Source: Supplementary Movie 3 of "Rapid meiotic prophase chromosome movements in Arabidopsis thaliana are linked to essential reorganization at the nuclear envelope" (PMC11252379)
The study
The authors film whole living anthers (male reproductive organs) of Arabidopsis by 3D time-lapse confocal microscopy, track centromeres in meiocytes and in the surrounding somatic cells, and compare stages of meiotic prophase I and mutants.

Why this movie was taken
It is one of four wild-type movies (Movies 3-6), one per stage; this one is leptotene, staged after filming by fixing, spreading and DAPI-staining the same anther. Green is GFP-CENH3, marking centromeres in meiotic and somatic cells; magenta is REC8-RFP, used to identify the meiocytes. Overlap looks white. In a similar anther, the paper attributes magenta at the anther edge to background from chloroplasts of somatic cells. Single view; tracks are said to be shown for three meiocytes and several somatic centromeres. The acquisition lasted 119 s; no clock is visible in the first and last frames. There is a scale bar, but its length is missing from the available caption. The movie number was worked out from file order and caption.

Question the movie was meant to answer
How do meiocyte centromeres behave over about two minutes at this stage, compared with somatic centromeres?

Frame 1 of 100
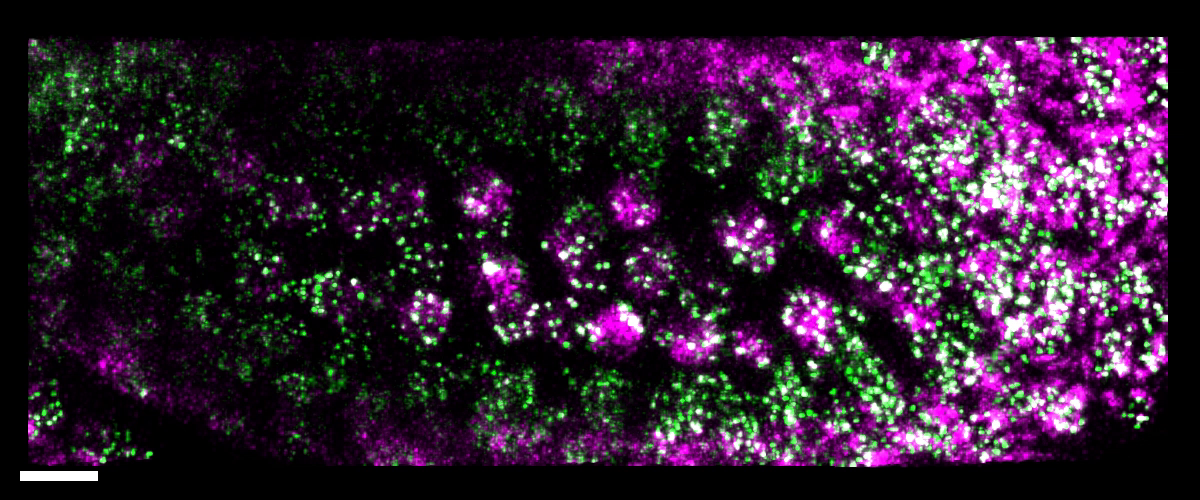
This is a living anther lobe in which a central column of meiocytes, the cells that will form pollen, is surrounded by layers of somatic wall cells. GFP-CENH3 reports the centromeric chromatin of both cell types, while REC8-RFP, a meiotic cohesin subunit that holds sister chromatids together along the chromosome axes, picks out the meiocytes. Arabidopsis has ten chromosomes, so before homologues pair, a leptotene nucleus should hold about ten separate centromeres.

In other organisms, prophase chromosomes are moved by cytoskeletal forces passed through SUN-KASH bridges in the nuclear envelope, often to attached telomeres. Centromeres would then report motion passed along the chromosome, and somatic centromeres provide a comparison within the same tissue, including for drift of the whole anther.

The meiocytes now appear as separate REC8-positive nuclei, each with several dispersed CENH3 foci, many near the nuclear margin, as expected for unpaired chromosomes, though overlap in depth prevents a firm count. In some, REC8 and the foci sit unevenly, perhaps because a nucleolus excludes chromatin. The flanking cells have crowded CENH3 foci and little REC8, fitting somatic wall layers, probably including tapetum; the strong REC8-channel signal at the anther edge is probably chloroplast background. One frame cannot yet show whether anything moves.

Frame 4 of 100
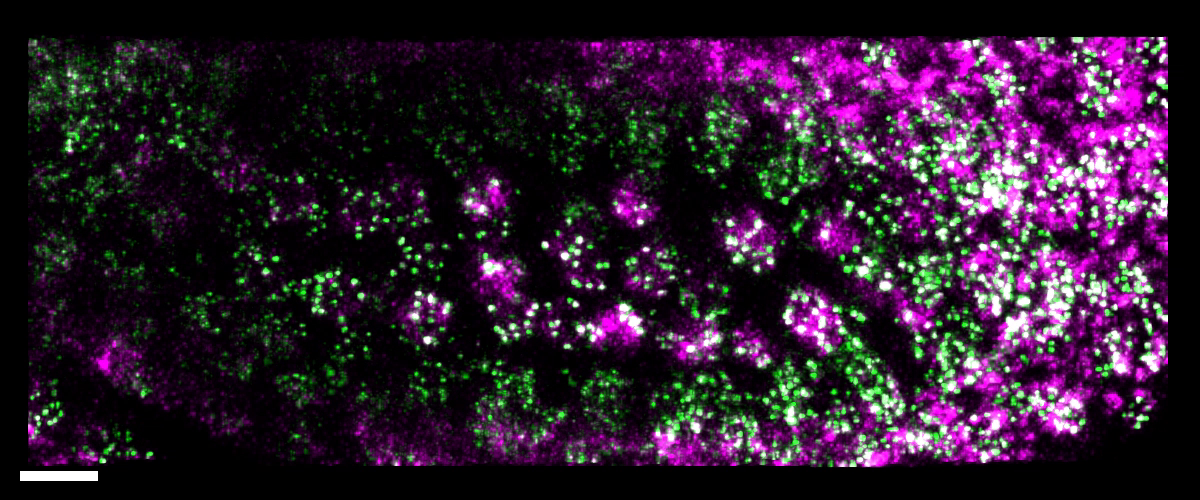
The meiocyte centromeres only jitter in place. The pattern holds still and then changes in one step, because each time point spans about three movie frames, so this is a single interval of roughly seven seconds. In that step the tissue as a whole stays put, while individual CENH3 foci move by about 2% of a nuclear diameter, in scattered directions and by the same amount in meiocytes and in somatic wall cells. Thermally driven chromatin and the limits of locating a small spot could both give such jitter, so nothing here yet points to pulling on the meiotic chromosomes.

The clearest change is in REC8-RFP, which drops by about an eighth in the meiocyte column, against only about 4% in the wall and at the crowded end. Bleaching of the RFP is the likeliest cause, since cohesin holding the sister chromatids should not leave within seconds and the signal at the anther edge is probably chloroplast background that bleaches less. Telling real transport from jitter requires meiotic foci to move relative to one another while nearby somatic foci stay fixed, over several time points.

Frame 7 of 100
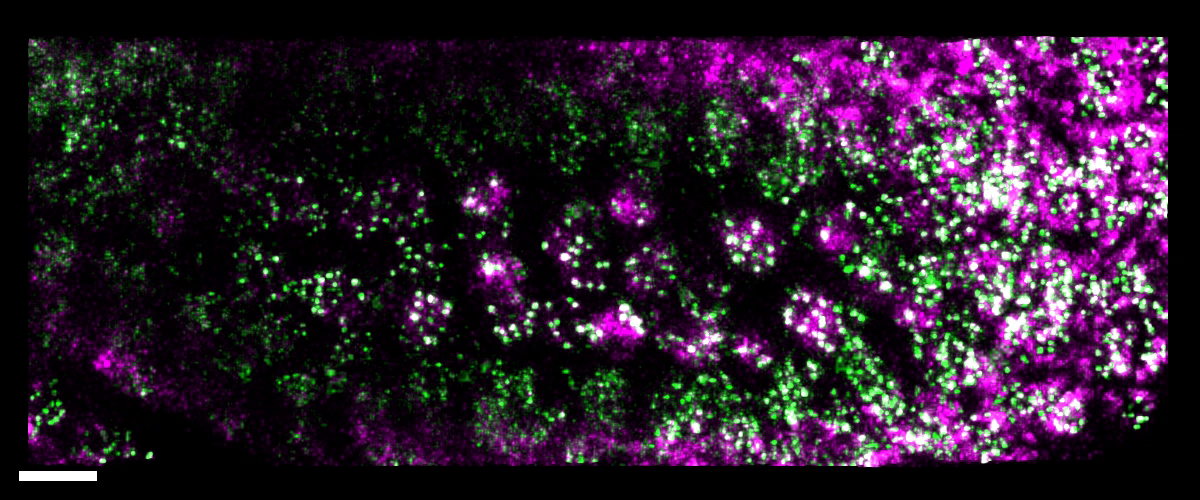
The leptotene centromeres again keep their broad arrangement within each nucleus. The ring-like set of CENH3 foci in one central meiocyte and the clusters in its neighbours remain recognisable after another single step, without clear nuclear rotation or gathering of foci to one side. Somatic wall foci jitter by the same small amount, and the anther does not shift, so the two populations are still alike. Each step represents roughly seven seconds, which limits only fast, large displacements. REC8-RFP in the meiocytes fades a little further while their CENH3 foci persist, as expected if the RFP is bleaching.

Such stability would make sense if leptotene chromosomes are not yet strongly coupled to the cytoskeleton. In fixed Arabidopsis meiocytes, telomeres are associated with the nucleolus at the onset of meiosis, rather than clustered together at the nuclear envelope (PMC3436855). Whether that applies here is a guess, because telomeres and nucleoli are unlabelled; slower centromere motion could still accumulate over later steps.

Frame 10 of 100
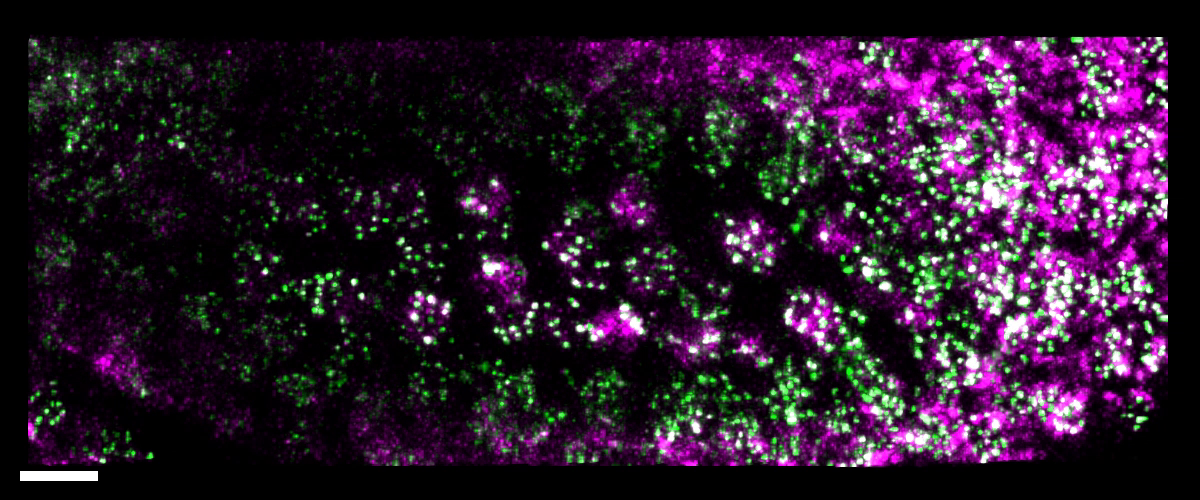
The meiocyte centromeres still stay in place as sets. After this third single step, about 20 seconds into the recording, the ring of CENH3 foci in the central meiocyte and the groups in its neighbours can still be matched to their earlier positions. No nucleus has clearly rotated, and no centromere has crossed its nucleus.

CENH3 foci dim together by roughly a tenth in meiocytes, wall cells and the crowded end, without any shared displacement. A change common to cells in meiosis and cells outside it is more likely a dip in excitation or detection than biology. Centromere loss is an unlikely explanation: in Arabidopsis, CENH3 is loaded mainly in G2, though meiosis uses partly different loading rules (PMC3111537), and its chromatin content should not change within seconds. REC8-RFP in the meiocytes is down to about three quarters of its starting level, a steady decline that fits bleaching.

Small jiggling would also be expected from thermally driven chromatin in any nucleus. Sustained displacement within a meiocyte, beyond that of somatic foci, has not appeared.

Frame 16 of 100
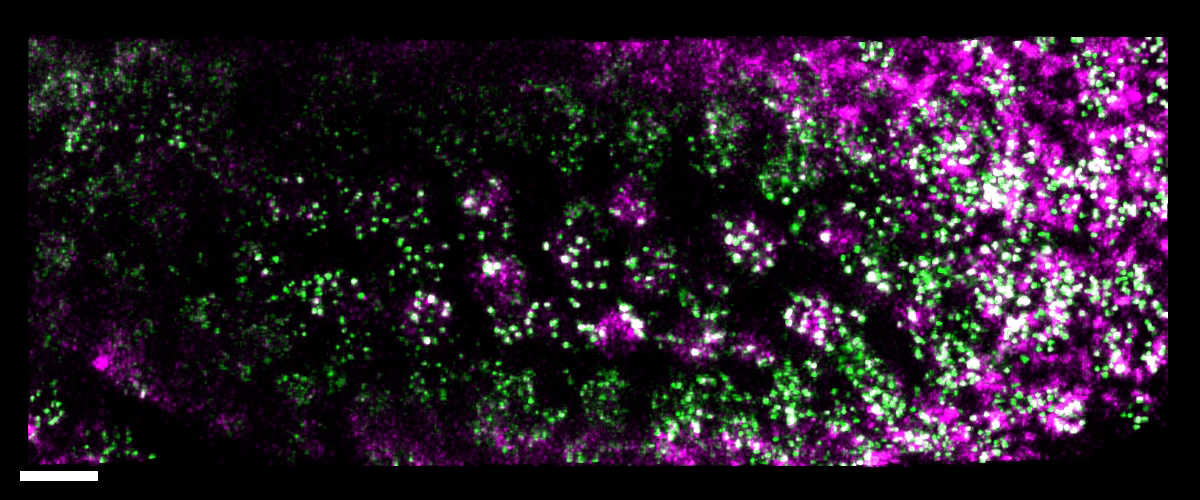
The leptotene meiocytes keep their centromeres in much the same arrangement through two further time steps, to about 33 seconds. The bright paired foci in one meiocyte stay on the same side of its REC8 territory, and the ring-like sets in its neighbours keep their layout. In the meiocyte with the brightest REC8 signal, the set of foci has crept in one direction by about 4% of a nuclear diameter since the start, a small slide of the whole group that need not involve any pull on single chromosomes.

At the second step, CENH3 foci brighten again by about a tenth in meiocytes and nearly as much in the wall, with a smaller rise at the crowded end and no tissue displacement. This reverses much of the earlier field-wide dip and again fits a detection change. Meiocyte REC8-RFP, in contrast, continues to fall through both steps.

Chromosomes pulled persistently and strongly by the cytoskeleton should by now have displaced some meiotic foci well beyond somatic ones. None clearly has, so any pulling at this stage is probably weak, slow or intermittent.

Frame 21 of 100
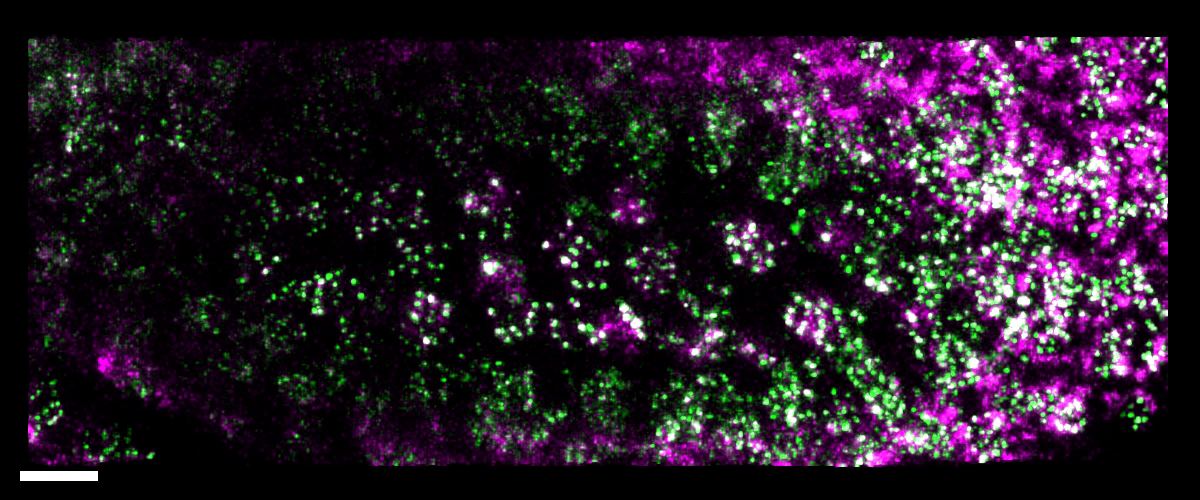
The leptotene meiocytes still hold their centromeres near their starting places through two more time steps, to about 46 seconds. The ring-like CENH3 sets and the tight group in the meiocyte nearest the crowded end keep their layout, and any turning of a nucleus is still only a few degrees. Somatic centromeres are just as stationary as groups, so neither population yet stands out as more mobile.

The diffuse REC8-RFP signal in the meiocytes is now about a third below its starting level, while their CENH3 foci remain easy to see. The loss has been gradual, fastest at the beginning and slowing since, and CENH3 foci brighten slightly at the second step, so RFP bleaching explains it better than a focus change. Cohesin removal is unlikely. In Arabidopsis male meiosis, WAPL strips most REC8 from chromosomes before anaphase I (PMC6465247), but mainly from diplotene onward (PMC4102442), and a leptotene nucleus losing a third of its cohesin within a minute would be far too early and too fast. Centromere positions are therefore better evidence than REC8 brightness here.

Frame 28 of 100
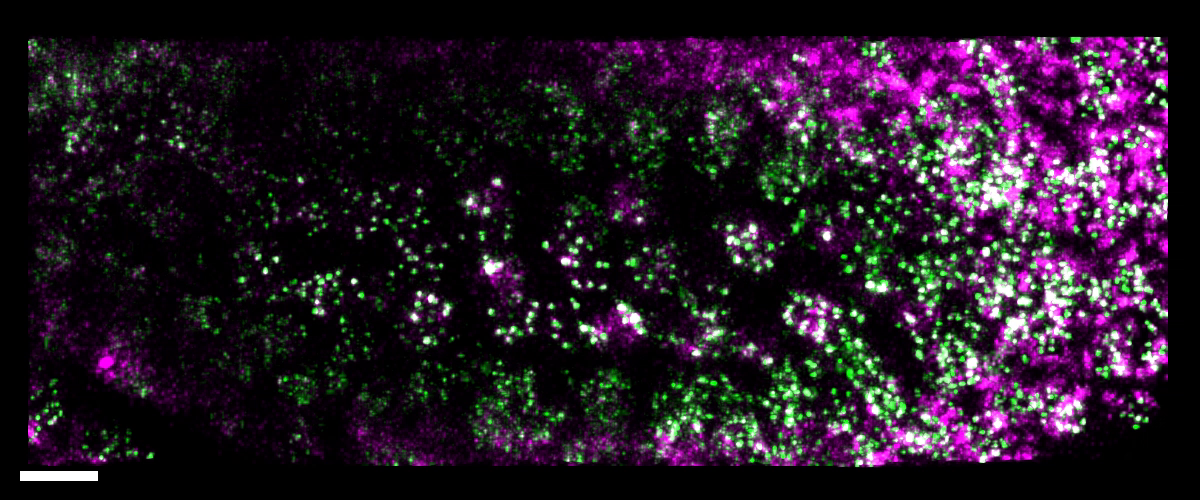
One leptotene meiocyte begins to depart from stillness, while most centromeres remain confined to their own neighbourhoods through two more steps, to about one minute. In the mid-column meiocyte with a loose CENH3 set, next but one to the crowded end, the foci have together turned by roughly 10 degrees since the start, accumulated over many steps. The compact group in the meiocyte nearest the crowded end and the ring-like sets show only small changes in spacing, and somatic groups hardly turn at all. Slow rotation of that nucleus, or of its chromatin inside it, would carry all its centromeres round together; a tilt in depth could look similar.

The somatic foci and chloroplast-like background at the crowded end do not shift as a body at either step, so tissue wobble cannot explain the turn. REC8-RFP in the meiocytes keeps falling slowly, now about 40% below its start, which fits continued bleaching. Most meiotic chromatin thus looks about as constrained as somatic chromatin so far, although sub-micrometre differences could escape this view.

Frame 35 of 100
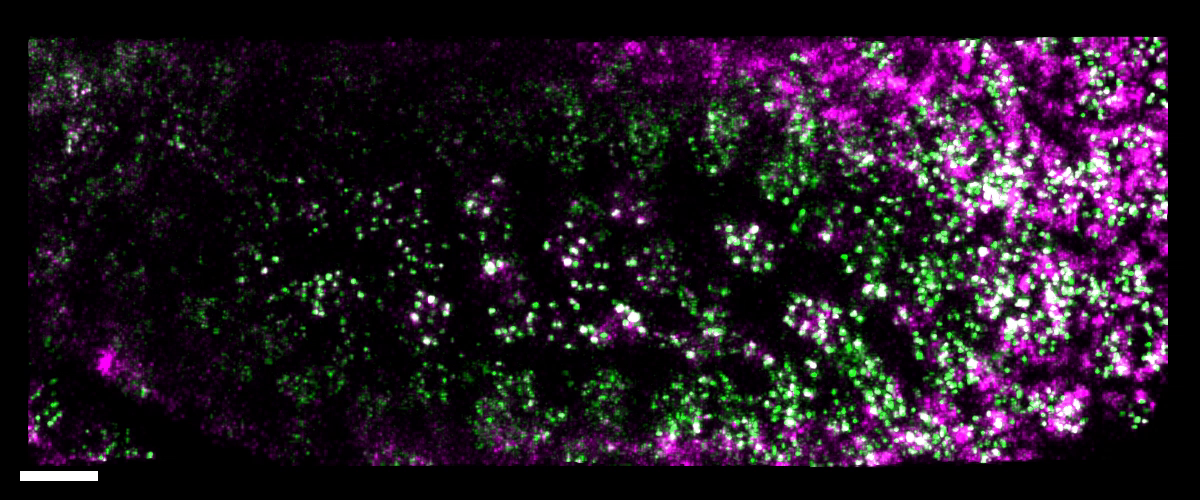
The leptotene centromeres still do not travel across their nuclei: through about three more steps, to about 80 seconds, most stay within the same small neighbourhoods. The compact CENH3 group near the crowded end, the bright focus beside a REC8 patch in mid-column and the looser sets farther along keep recognisable layouts. The one turning meiocyte continues slowly in the same sense, to somewhat more than 10 degrees in all, so its motion is persistent but very slow. Somatic clusters at the crowded end are equally recognisable and do not turn.

With two thirds of the recording passed, vigorous sustained pulling in these nuclei is unlikely, though small or slow motion is not. Rapid chromosome movements and nuclear rotations have been reported in live maize meiocytes (reviewed in PMC4093829), described at zygotene and pachytene, so leptotene here may precede such activity. Somatic centromeres are probably held by a different constraint, often as heterochromatin near the nuclear periphery, so similar stillness need not mean the same mechanism.

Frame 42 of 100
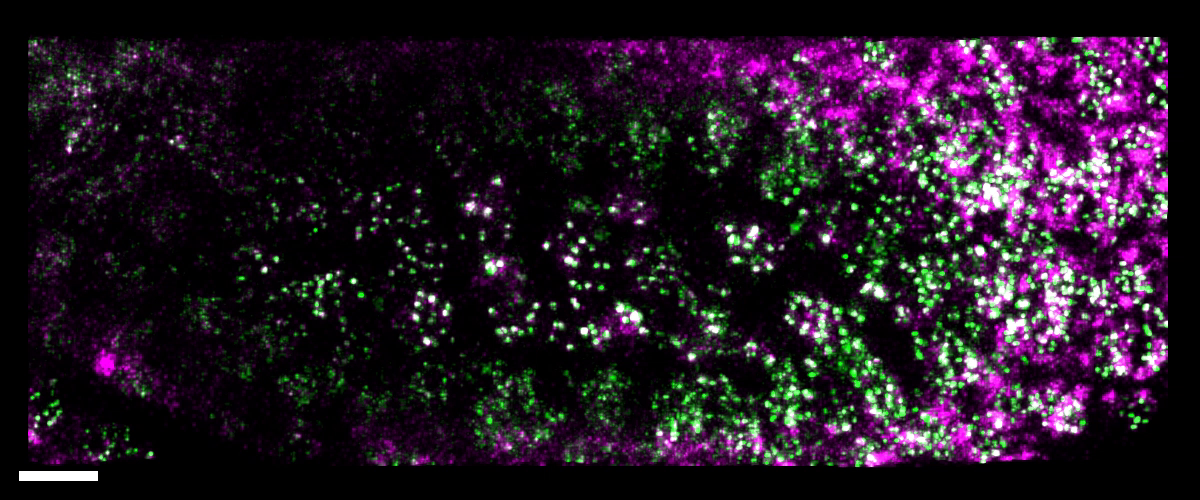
Most leptotene meiocytes still hold their centromeres in place through two more time steps, to about 93 seconds. The compact CENH3 group near the crowded end, the ring-like sets in mid-column and the bright focus beside a REC8 patch stay recognisable, with small differences in spacing. The meiocyte with the loose set has now turned by roughly 15 degrees since the start, well beyond any somatic group, but at this rate a full turn would take tens of minutes. Somatic foci at the crowded end keep their neighbours, without shared displacement.

The time scale makes this informative. In other plant cells, myosins can carry organelles along actin at micrometres per second, so a chromosome firmly coupled to such transport could cross a nucleus within seconds. These centromeres do not, which suggests that such coupling is absent, weak or balanced by chromatin constraint. Centromeres could also stay still while distant telomeres move, since slack chromosome arms may absorb the motion; telomeres are unlabelled here.

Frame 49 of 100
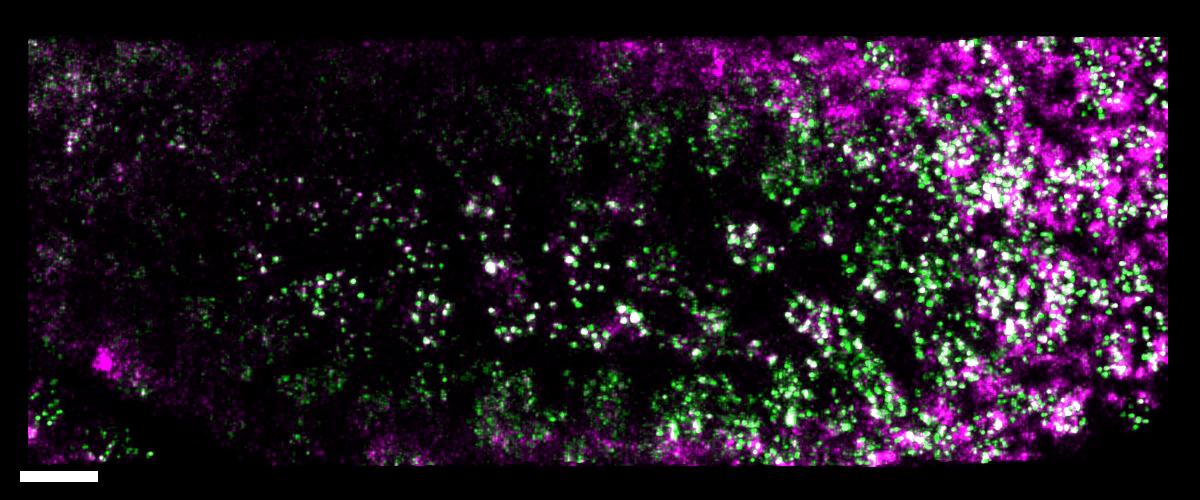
The leptotene centromeres are still mostly in their starting neighbourhoods near the end of the recording, at about 112 seconds. Through three more small steps, the compact CENH3 group nearest the crowded end, the ring-like set in mid-column and the pair beside a REC8 patch keep their neighbours, although foci within the compact group have crowded closer into a small ring and a row. The slowly turning meiocyte has reached roughly 15 to 20 degrees. Across the column, typical displacement since the start is about 7% of a nuclear diameter, hardly more than the 6% of somatic foci.

These displacements do accumulate slowly in both cell types, rather than levelling off as they would for chromatin jiggling around one fixed tether. Slow chromatin wandering, together with small shifts or turns of whole nuclei, would produce this, and none of it needs strong cytoskeletal pulling.

REC8-RFP in the meiocyte column has fallen to about half its starting level after a smooth decline, so bleaching is the likeliest cause; CENH3 foci remain clear.

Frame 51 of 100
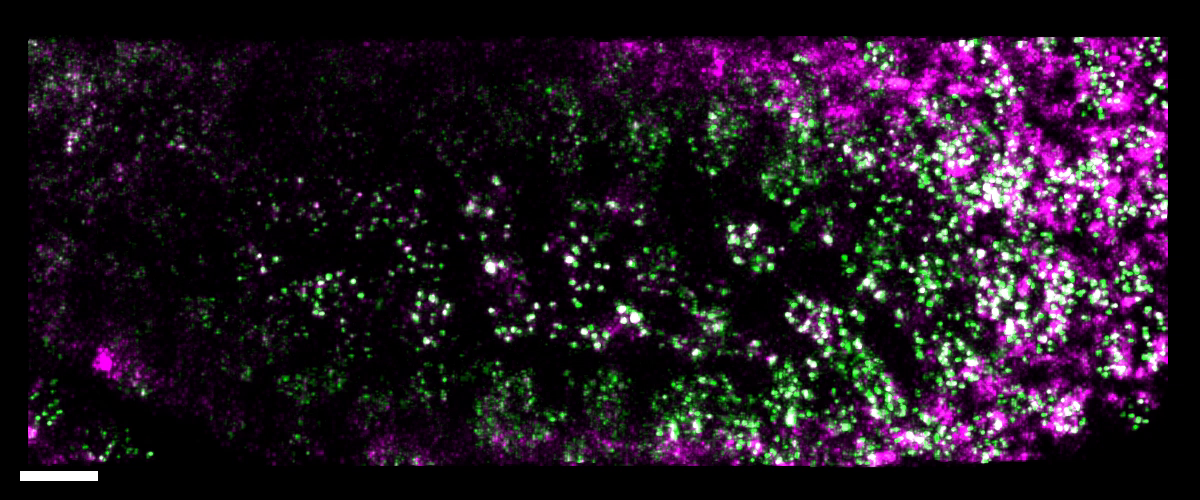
The leptotene meiocytes and the somatic cells are shown at the same time point as before, about 112 seconds, so nothing in the living anther has had time to change. The mid-column ring, the bright pair beside a REC8 patch and the compact group nearest the crowded end are as they were, and the somatic foci and REC8-channel background around them are equally unchanged.

What this state does show is the outcome of nearly two minutes of leptotene: meiotic centromeres remain dispersed rather than gathered to one side, most sets can still be recognised from the start, and REC8-RFP has faded without any matching change in centromere layout. Any general difference from somatic centromeres must therefore be small.

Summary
In this living anther, REC8-positive meiocytes form a central column surrounded by somatic wall cells, and GFP-CENH3 marks centromeres in both. REC8 cohesin helps build chromosome axes and hold sister chromatids together; in other organisms, cytoskeletal forces passing through the nuclear envelope can move such chromosomes. Frames 1-51 run through nearly the whole 119 s acquisition in steps of roughly seven seconds, and frames 52-100 replay it as tracks of three meiocytes and several somatic centromeres. Leptotene centromeres stayed dispersed and mostly in their starting neighbourhoods, with no clustering to one side and no crossing of a nucleus. The tissue hardly drifted. One mid-column meiocyte turned its whole centromere set slowly, by roughly 15 to 25 degrees, while somatic groups did not. Meiocyte REC8-RFP fell smoothly to about half, fastest at the start, while CENH3 foci persisted; the same fading occurs in the zygotene and pachytene movies, so bleaching is the likely cause.

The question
Leptotene meiocyte centromeres behave much like somatic centromeres. Over the recording, typical displacement in the fluorescence was about 7% of a nuclear diameter in meiocytes and 6% in somatic cells, with slow accumulation in both. The tracks agree broadly: one meiocyte moved less per step than the somatic centromeres, and two moved somewhat more, ending about 1.5 and 3 times as far from their starts. The same measurement in the zygotene and pachytene movies finds meiotic centromeres moving about three times as far per step as somatic ones, so strong movement would have been seen here. The authors' own averages, 55 nm/s in meiotic and 46 nm/s in somatic nuclei, were reported as no difference. This answers the question for this anther, within limits: only three meiocytes are tracked, the view is a projection, and the scale bar length is missing.

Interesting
First, the turning meiocyte moved its foci together in one sense throughout, while the tracked meiocyte nearest the crowded end turned about 5 to 11 degrees the other way, so tissue rotation is not the cause. Slow nuclear rotation or the first weak cytoskeletal coupling could explain it, as could a tilt in depth. The turn is fairly clear, its cause a guess; 3D tracks with an envelope marker and actin inhibition would test it.

Second, several meiocytes hold CENH3 foci around a centre with few foci. A nucleolus may displace chromatin, or centromeres may be tethered at the envelope. The arrangement is moderately certain, its cause uncertain; labelling nucleolus and envelope in 3D would test it.

Third, many meiocyte foci overlap with REC8-channel signal even after the diffuse signal has faded. Somatic foci of equal CENH3 brightness, in cells without meiotic REC8, show nearly as much excess, so GFP leaking into the RFP channel probably explains most of it. A small remainder in meiocytes could be centromeric cohesin; single-label controls would decide.

Fourth, a REC8-channel patch at the anther margin, far from the crowded end, brightens in place, mostly in the first step and then slowly, while meiocyte REC8 fades. It could be a somatic chloroplast whose fluorescence rises under illumination. The change is clear, its identity a guess; chlorophyll spectra or a plastid marker would test it.

